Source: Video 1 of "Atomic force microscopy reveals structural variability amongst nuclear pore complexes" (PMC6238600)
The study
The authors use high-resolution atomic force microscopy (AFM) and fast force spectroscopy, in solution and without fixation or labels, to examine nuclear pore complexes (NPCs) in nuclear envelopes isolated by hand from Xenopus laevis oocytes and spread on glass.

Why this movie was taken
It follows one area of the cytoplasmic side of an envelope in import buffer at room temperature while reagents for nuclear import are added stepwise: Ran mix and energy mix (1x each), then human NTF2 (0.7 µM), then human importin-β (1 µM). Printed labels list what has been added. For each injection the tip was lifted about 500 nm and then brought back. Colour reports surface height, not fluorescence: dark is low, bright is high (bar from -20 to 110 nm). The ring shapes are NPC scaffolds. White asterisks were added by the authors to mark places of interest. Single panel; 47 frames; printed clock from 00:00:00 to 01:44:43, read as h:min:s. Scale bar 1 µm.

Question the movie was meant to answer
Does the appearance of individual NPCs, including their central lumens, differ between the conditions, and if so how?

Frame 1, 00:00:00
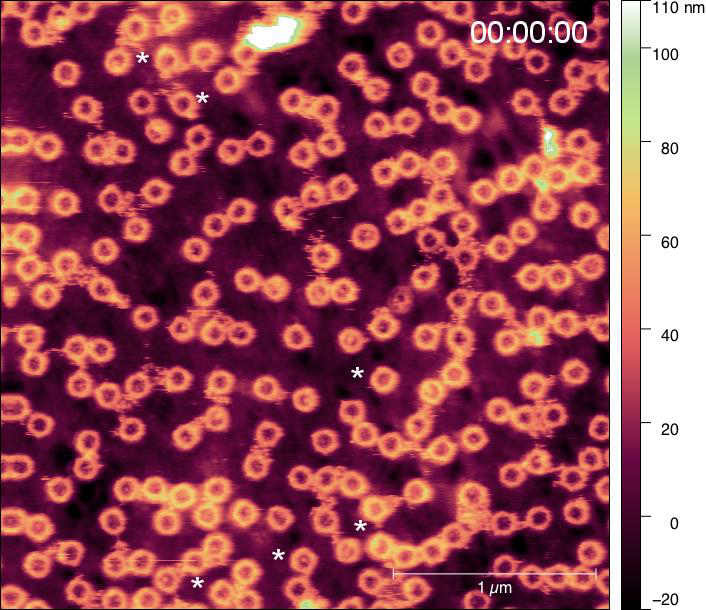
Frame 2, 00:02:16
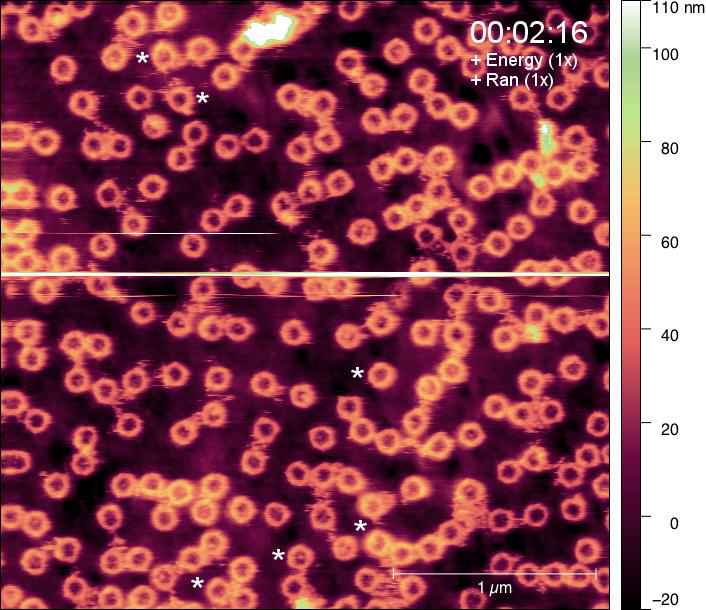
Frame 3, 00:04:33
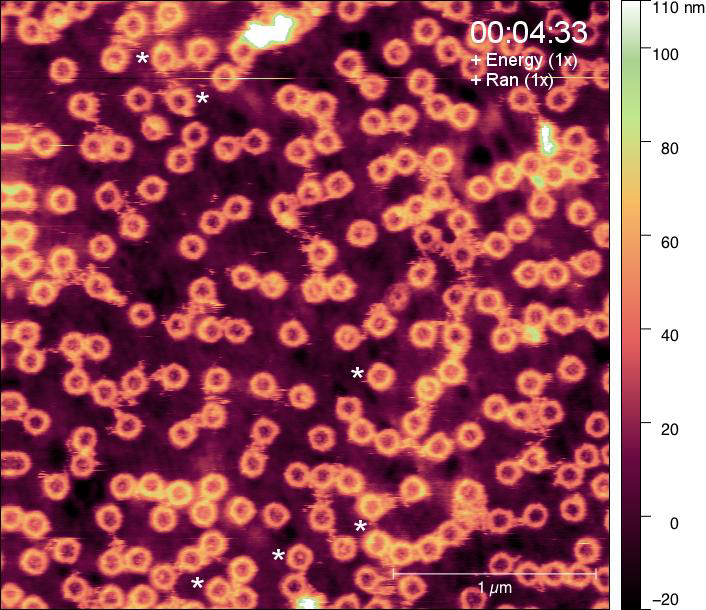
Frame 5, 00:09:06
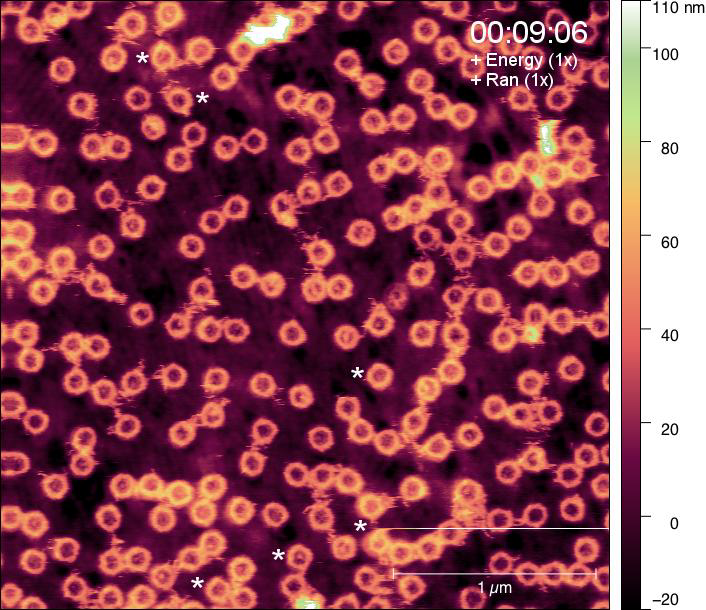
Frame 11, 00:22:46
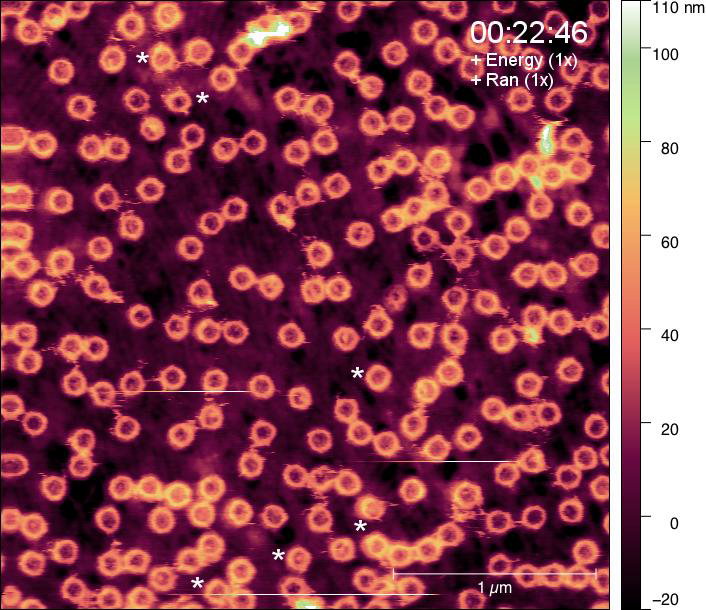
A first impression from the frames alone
Pores differ persistently in rim thickness and height, and the thin-rimmed ones seem to fill less after importin-β. Seen: a minority of pores have narrow, angular, lower rims and very dark lumens from the first scan and keep that look through Ran and NTF2. After importin-β they look lower and more star-shaped or grainy than their flat-topped neighbours. I judged this by eye and did not measure it pore by pore. Inference: pores in one envelope may carry different amounts of cytoplasmic-ring or FG nucleoporins, and that starting composition may predict receptor capacity. Local damage during hand isolation is the main alternative. Both readings imply lasting pore-to-pore variability rather than fluctuation.

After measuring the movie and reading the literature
Low-rimmed pores end lower, not filled less
In one area of one frog-egg nuclear envelope, individual nuclear pores kept their own rim height for over an hour, and the 30 lowest, thinnest of 147 pores ended lower after importin-β because they started lower, with no sign that as a group they gained less height than the others.

First, what could not be tested: there is no nucleoporin label, no buffer-only control for the importin-β injection and no second movie. Everything below concerns surface height in one area of one envelope.

The first reader saw pores with low, thin rims and dark lumens that kept this look and seemed to fill less after importin-β. I converted colours to nanometres, registered the movie and followed 147 pores.

The persistence is real. From the Ran scans to the late NTF2 scans pores keep their rank in rim height (0.97), lumen (0.95) and rim width (0.83). Of the 30 thinnest, 24 stayed in the thinnest fifth. They are the low end of a continuous spread in rim height.

The thin pores do end lower: 30 of 30 finish below the other pores' median. That is what the eye caught. But they do not gain less. All 147 pores gained, and 21 of 30 thin pores gained at or above the others' median. Mean gains are 17.3 and 15.7 nm, or 17.3 and 16.5 once pores already plugged are set aside. A planted 3 nm shortfall was detected, so a large deficit is excluded and a small one is not. Thin pores are not grainier as a group, though two of the named ones are above average.

Some results cut against a simple 'start plus a fixed step'. Gains range from 4 to 27 nm. Narrower rims gain somewhat more, even with lumen and rim height held (-0.34) and without plugged pores (-0.31). Lumens end within 5 nm of their rim in 98 of 147 pores, not all. So starting shape carries some information, in the direction opposite to the one proposed. Room in the lumen or a change of tip could cause this; neither was tested.

The strand-linked patch holds two thin low gainers (8 and 13 nm) and a ghost ring that barely changes, but also a thin pore with normal gain. Damage there is a guess from three rings.

What sets a pore's lasting height is open. Height does not count molecules: in FG films importin-β changed thickness only moderately, and yeast mutants richer in FG repeats enrich more Kap95, so composition could still matter unseen.

The paper already reports variability, stability over 17 minutes and filling of all pores, and plots averaged profiles. The per-pore comparison is the only addition, and it mainly deflates the proposed link.

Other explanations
1. Nup/FG composition sets receptor capacity, with thin pores binding less. For: lasting pore identity. Against: no gain deficit, 21 of 30 at or above median. A deficit below about 2 nm, or one hidden below the surface, is not excluded. About 0.07 as a general rule.

2. Local damage or partial assembly. For: pores 143, 152 and the ghost ring lie together in a frayed patch. Against: 3 rings only; the patch also holds thin pore 111 with normal gain (16.0) and an average-rimmed pore with low gain (10.5). About 0.4 for those rings, 0.1-0.15 for thin pores in general.

3. Artefact of levelling, crowding or tip change. For: median rim width rises 27 to 32 nm across an injection and background shifts at importin-β; a fixed membrane error would preserve offset and leave gain alone. Against as full cause: score unrelated to x, y, background or neighbours (|rho| ≤0.11), close-pair differences keep rim vs final height (0.71), and the no-background version agrees. Sole cause about 0.1, part about 0.3.

4. Ceiling in plugged pores. For: removing the tallest-lumen 15% shrinks score vs gain from 0.35 to 0.16, p=0.08. Against as the whole story: rim width vs gain stays -0.31. About 0.7 for most of the trend.

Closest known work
Nearest: PMC6238600 (opened; source) has the heterogeneity, stability and filling of all pores. Left as new: rim-height persistence quantified per pore over about 70 min, and the test of starting shape against gain in 147 pores.
PMC12717009 (opened, passages; HS-AFM, yeast NPCs): Kap95 restores central height dose-dependently; FG-richer mutants enrich more Kap95. Differs: comparison between strains, not between neighbouring wild-type pores by rim shape.
PMC4874776 (opened, passages): importin-β on FG films gives moderate thickness change; films, not pores; warns that height is a weak proxy for binding.
PMC4491817 (opened, passages): averaged cryo-ET of Xenopus oocyte NPCs, channel more variable than rings.
PMC12143695 (opened, passages): meeting report, no rim classes.
PMC4375889 (not opened, abstract only): stable importin-β pool at NPCs.
Searches found no per-pore rim vs gain study; they cover titles and abstracts only.

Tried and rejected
Discrete classes (rim and score unimodal; rim-width fit discarded). Thin pores fill less (rejected by independent baseline, lowest-rim quintile, early frames 15.1 vs 12.4, no-background version and unplugged comparison). Grain or star shape as a class trait. 'Thin pores gain more' as a group: not claimed, p=0.31 without plugs. 'Constant increment' and 'all pores fill flush with the rim', which I wrote earlier: withdrawn after the counts in a check. Position, background and crowding as sole cause. A check failed on syntax and was rerun as a check.

